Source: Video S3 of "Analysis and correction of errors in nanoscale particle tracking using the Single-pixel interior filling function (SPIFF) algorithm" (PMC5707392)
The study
The authors examine how accurately tracking software locates very small objects (optically trapped silver nanoparticles and single fluorescent proteins) to better than one camera pixel, and test a method for correcting the tracked positions.

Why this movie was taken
It is a representative experimental video of a fluorescent single-molecule trajectory, from earlier experiments whose tracks are re-analysed here. Proteins labelled with fluorophores were imaged in vitro on double-stranded DNA extended by flow; there are no cells. Bright signal is fluorescence, in greyscale; the text does not say that the DNA itself is labelled. The layout is a single narrow dark image strip between plain pale margins, with no labels. The experiments were recorded at 20 frames per second (50 ms per frame); whether the movie file keeps every frame is not stated. No clock or scale bar is visible in the frames supplied. The protein, the flow condition and the flow direction in this clip are not given.

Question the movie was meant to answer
Where is the labelled molecule in each frame, and how, if at all, does its position change over time?

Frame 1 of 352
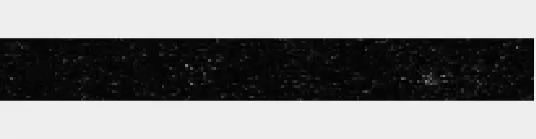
The system is a purified, fluorophore-labelled protein that can bind double-stranded DNA held extended by buffer flow, with no cells and no other machinery. The DNA shows no signal of its own here, so its path, probably along the strip's long axis, has to be inferred from where the protein goes.

In other work, many DNA-binding proteins find their targets by landing non-specifically, held largely by electrostatic contacts with the DNA, then sliding or hopping along the duplex under thermal kicks until they dissociate (PMC8041311). In comparable flow-stretching experiments, labelled peptides and proteins wander both ways along the DNA (PMC4740752), whereas a small protein freely diffusing in solution should move too fast to form a sharp spot in 50 ms. A steady drift could instead reflect flow pushing the protein. The experiment will probe which of these the molecule does, by following its position from frame to frame.

At this moment, one labelled protein may already be bound: a weak, compact cluster of signal lies about a fifth of the way from one end of the strip, as a single dim fluorophore could give. A looser scatter of bright pixels about a third of the way from the opposite end is less convincing and barely exceeds camera noise, and the region between them holds no clear molecule. One frame cannot show binding or motion; persistence will decide.

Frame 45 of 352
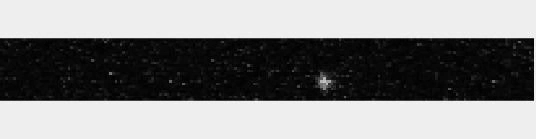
The labelled protein is probably bound to the DNA and moves both ways along it: the faint cluster suspected earlier persists, brightens and shifts far along the strip's long axis while straying only slightly sideways. The looser scatter does not persist and was probably noise. The movement is uneven. The protein first backs up by about a twenty-fourth of the strip's length in five frames. It then runs toward the middle by nearly a quarter between frames 6 and 20, rebounds by about an eighteenth in three frames, and from then until frame 43 wanders over only about a twentieth before drifting farther inward. Reversals this early fit thermally driven sliding or hopping better than smooth transport at flow speed. Net travel is still toward the far end, so a flow-induced bias remains possible.

Midway, the signal briefly dims and stretches along the presumed DNA axis, probably because the protein moved during the exposure, although fluorophore flicker could contribute. It then recovers as a compact spot, arguing against lasting dissociation or bleaching. The long run is followed in every frame, so it is not one jump to a different molecule. Only at frame 18 does the signal split into two spots, from motion within the exposure or a second molecule nearby.

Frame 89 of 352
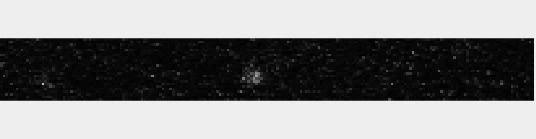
The labelled protein probably stays on the DNA and continues to wander both ways along it, as expected of thermally driven sliding or hopping. It hesitates between frames 51 and 57, then runs past the middle of the strip, covering about an eighth of the strip's length in only four frames. It then backs up by about a twelfth by frame 67 and returns by a similar distance over the next six frames. From there until now it rocks back and forth by up to about a twenty-second. Such large reversals weaken pure flow-driven transport. Net displacement is still in the original direction, so a weak flow bias on top of diffusion remains possible.

The signal becomes faint and spread near both turns, then recovers. Fast motion within an exposure, DNA fluctuating out of focus or fluorophore flicker could each explain this. Sideways movement stays small, consistent with confinement to the duplex. The final slow phase could be slower local diffusion or chance. The track continues from frame to frame, so replacement by another molecule is unlikely, though brief rebinding is not excluded.

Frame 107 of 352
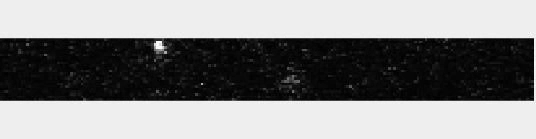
The labelled protein is probably still on the same DNA, and its wandering now takes it back across the middle of the strip, toward the end where it started. It advances about a twentieth of the strip's length by frame 95, loses nearly all of that in the four frames to frame 99, then runs back by about a twelfth in five frames, reaching frame 104 past the middle. It has since held roughly there. Such uneven, reversible movement further favours thermally driven sliding or hopping, and net motion against the earlier direction weakens a dominant flow bias. Its signal is faint and spread in the last frames, so the final small shift is uncertain.

In the last two frames a brighter, compact source enters from the strip's edge while the dim protein remains visible, so it is not that molecule relocated. It lies well to the side of the inferred DNA path. Its visible light is no greater than the dim protein gave at its sharpest, so one fluorophore held still near the surface could produce it. A multiply labelled molecule remains possible, since the edge hides part of the signal. Its persistence will help decide whether it is bound or passing.

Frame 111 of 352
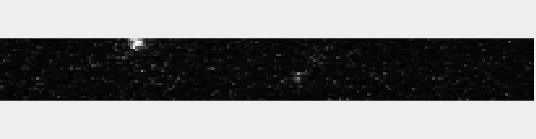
The labelled protein and the brighter newcomer move independently of each other. The newcomer persists in every frame, which rules out a single detector hit. It shuffles back and forth by up to about a forty-fifth of the strip's length, then covers about a twentieth in one step, so it is neither stuck nor simply carried by flow. It hugs the strip's edge, where part of its signal and any sideways motion are hidden. Binding to a second, parallel DNA is therefore one possibility, and loose movement near the surface another. Its brightness may mean several fluorophores, better illumination, or little motion blur.

The dim protein also reverses. It brightens as it steps one way, slips back further, then recovers most of that distance and fades. In each step the two molecules move in opposite directions, so stage drift or a shared surge of flow cannot account for both tracks. Thermal sliding or hopping fits the protein better, although stretching fluctuations of its DNA could add to the jitter.

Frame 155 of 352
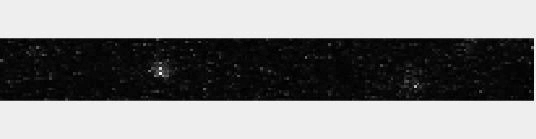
The labelled protein probably remains on its DNA and slides or hops again in its original direction, away from the end where it was first seen. It recrosses the middle by about a tenth of the strip's length within seven frames. Over the next fifteen it makes a round trip, backing up by about a seventeenth by frame 124 and returning by frame 127. It drifts a little farther out, then covers about an eighth between frames 144 and 151 and turns back slightly at the end. Slow phases and reversals between runs fit one-dimensional diffusion, but the renewed net travel in this direction keeps a weak flow bias plausible.

The signal spreads along the DNA axis around the last run, perhaps from motion within the exposure, then returns brighter and slightly to one side. DNA fluctuating into better focus could explain this.

The bright newcomer swings sideways by about a third of the strip's width in one frame and is gone in the next. A molecule held on a taut, parallel DNA could not do that, so it was probably passing near the surface or loosely held; it then dissociated, bleached or left the focal layer. A separate diffuse signal crosses the strip sideways near frames 130 to 133, and another appears from about frame 145 and shifts sideways. Both are probably loosely held or passing molecules.

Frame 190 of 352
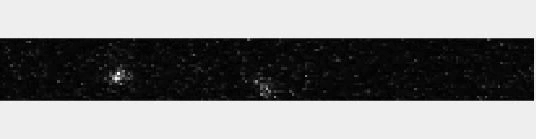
The labelled protein probably remains bound and keeps wandering back and forth over one stretch of its DNA without net progress. It covers about a seventeenth of the strip's length within six frames, is lost in noise near frame 164, and reappears close by. From frame 173 until now it swings over about a seventeenth of the strip, with several reversals, and ends near where that phase began. Repeated passes over the same stretch are what one-dimensional diffusion gives; DNA jitter may add to them.

The signal is compact and bright in some frames and spread in others, most strongly during fast moves. Motion blur, defocus or fluorophore flicker could explain this; replacement by another molecule during the brief loss cannot be excluded.

The diffuse second signal recurs progressively nearer the middle, but is lost around frame 173 and swings across much of the strip's width. If it is one molecule, it may ride a loosely held DNA or drift with flow near the surface; several passing molecules remain possible. Another faint patch shows beyond the protein, near the outer end, at frames 168 to 172, probably a molecule passing through. The second signal shifts the same way as the protein's net direction, leaving weak flow bias possible.

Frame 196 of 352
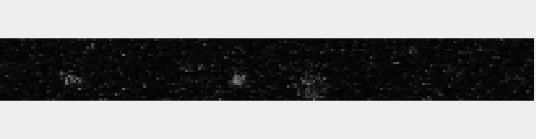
The labelled protein probably leaves its slow phase and slides or hops rapidly along the DNA, away from the end where it was first seen. It barely shifts for two frames, then covers about a tenth of the strip's length in the next four, fastest in the middle of the run. Its signal fades and spreads along the DNA axis, consistent with motion during each exposure, though defocus or fluorophore flicker may contribute.

The second signal nearly leaves the field sideways, then returns, sharpens and shifts the same way while level with the protein. If it is one molecule, it may now be held more tightly, perhaps on the same DNA, but replacement is possible.

A third, diffuse signal appears farther back and persists for three frames, probably a loosely held molecule. All three first shift the same way, which could be a shared flow or DNA fluctuation, but the third reverses in the last step while the other two continue. A common drift therefore cannot explain everything, although weak flow bias remains plausible.

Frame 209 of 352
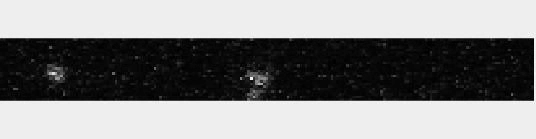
The labelled protein probably stays bound and reverses on its DNA, slipping back about a thirtieth of the strip's length over nine frames, then running about a seventeenth outward in the last four. Its signal almost vanishes just before it turns, then recovers compact and bright, arguing against lasting dissociation, though replacement is possible.

The second molecule now looks more firmly held: it brightens, sharpens and barely moves for seven frames. It then jumps back about a twenty-seventh in two frames and only partly returns. Its direction matches the protein's in most steps, and both shift sideways together during the jump. That could mean they share one DNA whose stretch fluctuates, or feel the same flow. In the final step they move oppositely, so at least part of the motion must be independent, as sliding or hopping predicts.

The third, diffuse signal comes and goes, swings sideways and ends beside the second. It may be a loosely held molecule or several passing ones; mere overlap does not show that they interact.

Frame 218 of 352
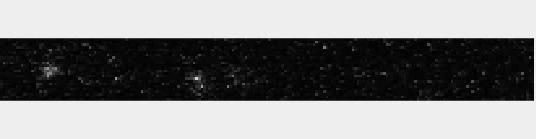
The labelled protein probably stays bound and enters another slow phase on its DNA, staying within about a sixtieth of the strip's length and ending slightly farther outward. It fades and spreads now, so the last small shift is uncertain. A stickier sequence, the end of the DNA or chance could each explain the stall.

The second molecule is far more mobile. It first backs up by about a thirtieth, is compact at frame 212, then nearly breaks up into noise. By frame 214 it is smeared along the DNA axis as it returns outward by about a twentieth, consistent with fast motion within the exposure. At frames 216 and 217 the signal there lies well to the side of the DNA path, near the edge where the third, diffuse signal was last seen at frame 210. By now a compact spot lies about a fourteenth farther out, while a weak patch remains on the DNA path where the second molecule had been. The spot is therefore more likely the third molecule passing by, with the second still in place but faint, than one molecule making a long run. Their overlap leaves the identities insecure.

The protein's near-stillness during these swings argues against a uniform drift, and weakens the idea of shared DNA stretching unless the protein sits near a tether.

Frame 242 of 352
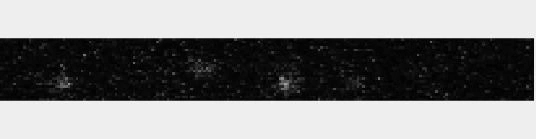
The labelled protein probably settles into its tightest hold so far, then resumes moving. For about twenty frames it brightens, sharpens and shifts by less than a hundredth of the strip's length, as expected when little motion blurs each exposure; a sticky sequence, the DNA end or surface adhesion could hold it. It fades at frames 240 and 241, and by now a faint, spread signal lies about a thirty-first farther back and to one side. The middle molecule also moves back, by about a thirteenth, and slightly to the same side in these last two frames. A displaced DNA, a flow fluctuation or a stage shift could carry both, so the sideways move need not mean that the original protein was lost, although replacement is possible.

Another faint molecule appears nearer the starting end and travels about a fifth of the strip's length outward between frames 222 and 234, with only a small reversal near frame 231, which keeps weak flow bias plausible. The middle region holds two signals by frame 234. They nearly merge at frame 239 and then lie well apart, the brighter one farther back and the more diffuse one farther out and to one side. They may be independent molecules passing each other, but identities cannot be followed through the overlap.

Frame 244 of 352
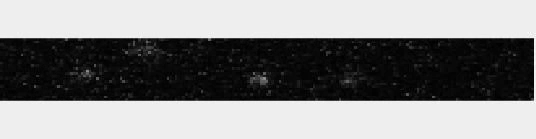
The four labelled molecules now seen probably move largely independently, and the case for weak flow bias loses some support. In the first step the three farther back all shift outward by about a thirtieth of the strip's length, while the outermost barely creeps back. A brief flow fluctuation could explain that shared shift, but chance could too. In the second step they diverge: the outermost molecule jumps back about a twenty-seventh and the one nearest the starting end slips back about a fiftieth, while the other two continue outward. Stage drift cannot produce such opposed motion; thermal sliding or hopping can.

The bright middle molecule breaks into an uneven signal, then is compact again after moving about a twentieth in total, probably still bound.

The diffuse molecule beyond it runs fastest, about a fourteenth in one step, and swings sideways by nearly a third of the strip's width. Sliding on a straight, taut duplex cannot do that, so it may ride a loose DNA, be unbound near the surface, or have been replaced.

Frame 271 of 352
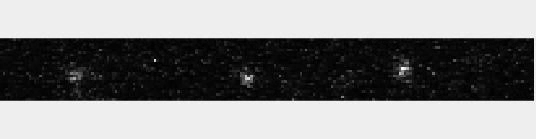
The labelled molecules first move largely together, then separate again, so a fluctuating flow or DNA stretch may briefly add to their own sliding or hopping. The outermost molecule and the bright middle one both shift outward by about a twenty-second of the strip's length in five frames, and both move back by about a fifteenth or more between frames 251 and 258. The molecule nearest the starting end partly follows, but by different amounts and with a reversal of its own. Stage drift could contribute to the common part but cannot explain the differences.

Afterward the shared motion fades: the outermost molecule swings back and forth by up to about a twenty-eighth, while the middle one moves outward by about an eighteenth by frame 269, then stays compact and brighter, consistent with a slow, bound phase.

The diffuse molecule swings sideways to the strip's edge, returns beside the outermost one as a clear spot at frames 256 to 258, and leaves by the opposite edge; several passing molecules could also explain this.

A bright source now lies nearer the starting end, to one side of the dim molecule's track. A signal enters there from the strip's edge at frame 269, and at frame 270 both a bright spot and the fainter dim molecule are visible. It is therefore probably a newly arrived protein, not the dim one brightening.

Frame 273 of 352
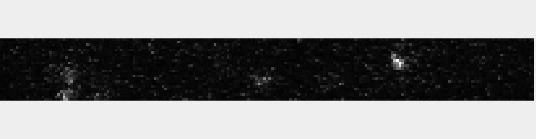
The labelled molecules again move largely independently, so sliding or hopping probably outweighs any shared flow or DNA stretching over these two frames. In the last step the middle molecule runs back by about a thirty-fifth of the strip's length, while the bright newcomer nearer the starting end shifts outward by about half as much. A common drift cannot produce that divergence.

The middle molecule leaves its slow phase: its signal breaks up before the run and stays faint and spread along the DNA axis, as fast motion within each exposure would produce. The newcomer persists, so it is a real source. It also swings sideways by about a ninth of the strip's width, perhaps on a fluctuating DNA.

The outermost molecule creeps outward and fades, perhaps by defocus. Beside it, another signal grows at the strip's edge, probably a molecule entering sideways, although part of the fading one being displaced is possible. A very faint patch between the middle molecule and the newcomer might be the earlier dim molecule.

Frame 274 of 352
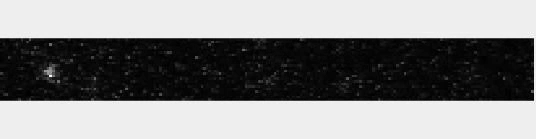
The bright newcomer nearer the starting end disappears in a single step, while a bright spot remains near the outer end. A lone fluorophore bleaching or blinking would do this, as would a protein dissociating and diffusing too fast to form a spot; it had been drifting sideways off the DNA path in the preceding frames, which favours departure. A weak patch farther outward lies on the DNA path close to where the dim molecule was seen two frames earlier, so it is more likely that molecule than the newcomer in rapid motion. The middle molecule is reduced to scattered pixels near its last position, continuing its earlier fading, as fast motion within the exposure or defocus would produce.

The surviving spot is compact and lies about a twenty-eighth of the strip's length beyond the outermost molecule's last position. That molecule may have slid outward and come back into focus, or the signal at the strip's edge may have moved inward; only one of the two is now visible. The brightening argues against a uniform loss of focus or illumination, so the newcomer's loss and the middle molecule's fading are probably separate events.

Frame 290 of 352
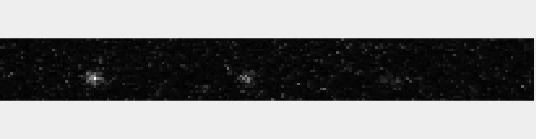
The outermost labelled protein probably stays on its DNA and makes a fast run back toward the starting end. It stays within about a fiftieth of the strip's length until frame 281, then covers about a thirteenth in five frames and stalls there from frame 286 until now. The middle molecule only rocks back and forth, ending slightly farther outward, so neither stage drift nor a shared flow explains the run. Sliding or hopping does, and a dominant outward bias looks less likely.

The middle molecule is detectable again by frame 275 and compact by frame 277, so its darkening lasted about a frame. The dim molecule nearer the starting end is followed in most frames at about the same place, then drifts back by about a thirteenth in the last few and becomes very faint. The bright newcomer does not return.

A diffuse signal beside the outermost protein swings to the strip's edge, appears on its other side at frame 285, then vanishes. If it is one molecule, it passed without blocking the protein, so it was probably on another DNA or loosely held near the surface.

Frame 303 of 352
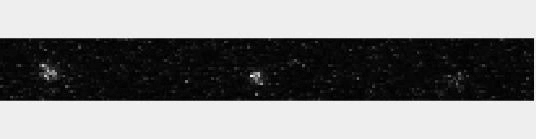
The three labelled molecules move mostly independently, and two of them make long runs in opposite directions, as expected of thermally driven sliding or hopping. The outermost protein reverses its last run: it shifts a little outward, pauses at frames 292 to 294, covers about a twentieth of the strip's length in the next three frames, then slows and nearly stalls. It ends about a twelfth farther out, close to where that earlier run began.

The faint molecule nearest the starting end instead travels back by about an eighth, fastest between frames 297 and 299, after the outermost protein's own fast step. A shared flow or stage drift cannot produce this, and any outward bias must be weak. The faint molecule's steady reappearance confirms it as a real source.

The middle molecule only rocks back and forth, by up to about a thirtieth per step.

The outermost protein fades and broadens around its run, then brightens but remains uneven, so motion blur, defocus or flicker may contribute. Brief rebinding cannot be excluded.

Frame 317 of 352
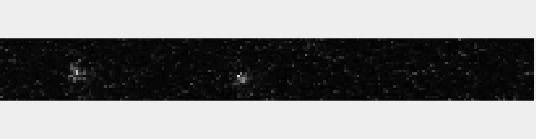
The two outer labelled molecules probably stay bound and keep sliding or hopping, while the one nearest the starting end is lost from view. The outermost protein and the middle molecule first slip back together, by about a twenty-fourth and a thirtieth of the strip's length by frame 308, then both reverse. The middle one makes the fastest run, about a seventeenth outward in two frames, and then holds still. Shared flow or DNA stretching may contribute, but the outermost protein moves back again by the end, leaving the pair about a twelfth of the strip closer together, so a uniform drift cannot explain their net motion.

The middle molecule nearly fades out at frames 315 and 316 and is compact again by now, while the outermost protein, already faint, stays detectable. Motion within the exposure, local defocus or flicker could explain this; a loss of illumination would have dimmed both. The third molecule steps outward at frame 313, appears as two weak patches at frame 314 and is gone from frame 315. Rapid motion or splitting from a neighbour could give the two patches; it then dissociated, bleached or remained too dim. Another molecule shows behind it at frame 308, is compact and bright at frame 309 and gone at 310, probably passing through.

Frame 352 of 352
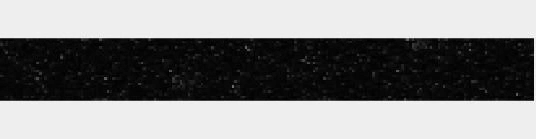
The middle labelled protein probably stays on its DNA, leaves the stretch it has long occupied, and then fades. It holds almost still until frame 325, slips back toward the starting end by about a twenty-second of the strip's length by frame 329, and returns slightly past its old place by frame 341. From frame 344 it runs outward by about an eighth in six frames, its longest run here, with little sideways motion. It disperses around frames 335 and 336 but is compact by frame 337, and again at frame 349 near the end of the run. Since frame 349 it has held near one place while weakening, and now only a weak patch remains there. Bleaching, dissociation or defocus could end the track.

The outermost protein is last seen at frame 318 and is gone in the next frame, as a single fluorophore bleaching or a protein dissociating would be. A much brighter source enters at the strip's edge near the outer end around frame 329, stays close to one place until frame 334, then vanishes; it lies too far sideways to identify as the lost protein. Another bright edge source, nearer the starting end, appears only at frame 323. Both are probably passing molecules.

Overall, reversible, mostly lengthwise wandering supports sliding or hopping; a weak outward bias remains unresolved.

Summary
A labelled protein probably binds flow-stretched DNA and is shuffled along it by thermal kicks, as sliding or hopping would do. Times assume every 50 ms frame was kept, giving about 18 s in total. The molecule first seen dimly at frame 1 backs up briefly, then lies roughly half the strip's length farther along by frame 155 (7.7 s) and about 70% by frame 218 (10.9 s). It travels in runs, stalls and reversals, with little sideways movement. A brighter source joins briefly at frames 106–112 (5.3–5.6 s) and leaves sideways. Other diffuse molecules appear from about frame 130 (6.5 s), and up to four molecules are visible by frame 244 (12.2 s). One of them stays near the middle of the strip from frame 196 to frame 344 (9.8–17.2 s). At frame 274 (13.7 s) a bright newcomer is lost and the middle molecule dims for about a frame. Two molecules make opposite runs by frame 303 (15.1 s). The outermost is last seen at frame 318 (15.9 s). The middle one then runs outward by an eighth of the strip and only a weak patch remains at frame 352 (17.6 s). Bleaching, dissociation or defocus could explain these losses.

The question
The movie answers this largely. The first molecule can be located in nearly every frame, and positions clearly change, mostly lengthwise. Reversals from the first frames onward, and opposed motion at frames 244 and 303, favour one-dimensional diffusion over uniform drift. Frame-to-frame lengthwise steps of the outermost and middle molecules are nearly uncorrelated overall, so shared drift is not the main cause. A weak outward bias remains possible. Position is uncertain when signals spread or fade, as at frames 164, 315 and 352, and identity is insecure after crossings around frames 216–242. With unlabelled DNA and no scale bar, the movie shows neither binding directly nor a diffusion coefficient in physical units. Judging sub-pixel accuracy would need the tracked positions.

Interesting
First, two places hold molecules repeatedly. The outermost returns to the same point at frames 209–240, 251, 274–281 and 299–305 and never passes it. The middle molecule stays within about a tenth of the strip for over 140 frames, returning to the same outward limit and seldom crossing it; a freely diffusing molecule with its short-time steps would seldom stay so confined. The outer limit could be the DNA end, and either could be a sticky sequence, an obstacle or surface adhesion. The first molecule also lingered near the middle limit before passing it, so that one is not an absolute barrier. Confidence is moderate for the confinement and low for the cause. Changing the sequence, mapping stalls on end-marked DNA and imaging without DNA would test it.

Second, the first molecule's net travel to the outer end is about two and a half times what its own short-time steps predict for unbiased diffusion. Flow may bias it, but chance remains possible, and the middle molecule shows no net travel for over 7 s. Confidence is low. Varying and reversing flow over many tracks would test it; varying salt, as done for a sliding peptide (PMC4740752), would help separate hopping from continuous sliding.

Third, some neighbours move together briefly. The outermost and middle molecules share lengthwise motion around frames 244–266 and some sideways wobble throughout. Diffuse molecules swing sideways, one apparently passing the outermost protein at frames 274–290. A shared DNA that fluctuates, flow or stage movement, and loosely held or separate DNA, could explain this. Confidence is moderate for the movements and low for the cause. Staining the DNA, adding fixed markers and labelling proteins in two colours would test it.

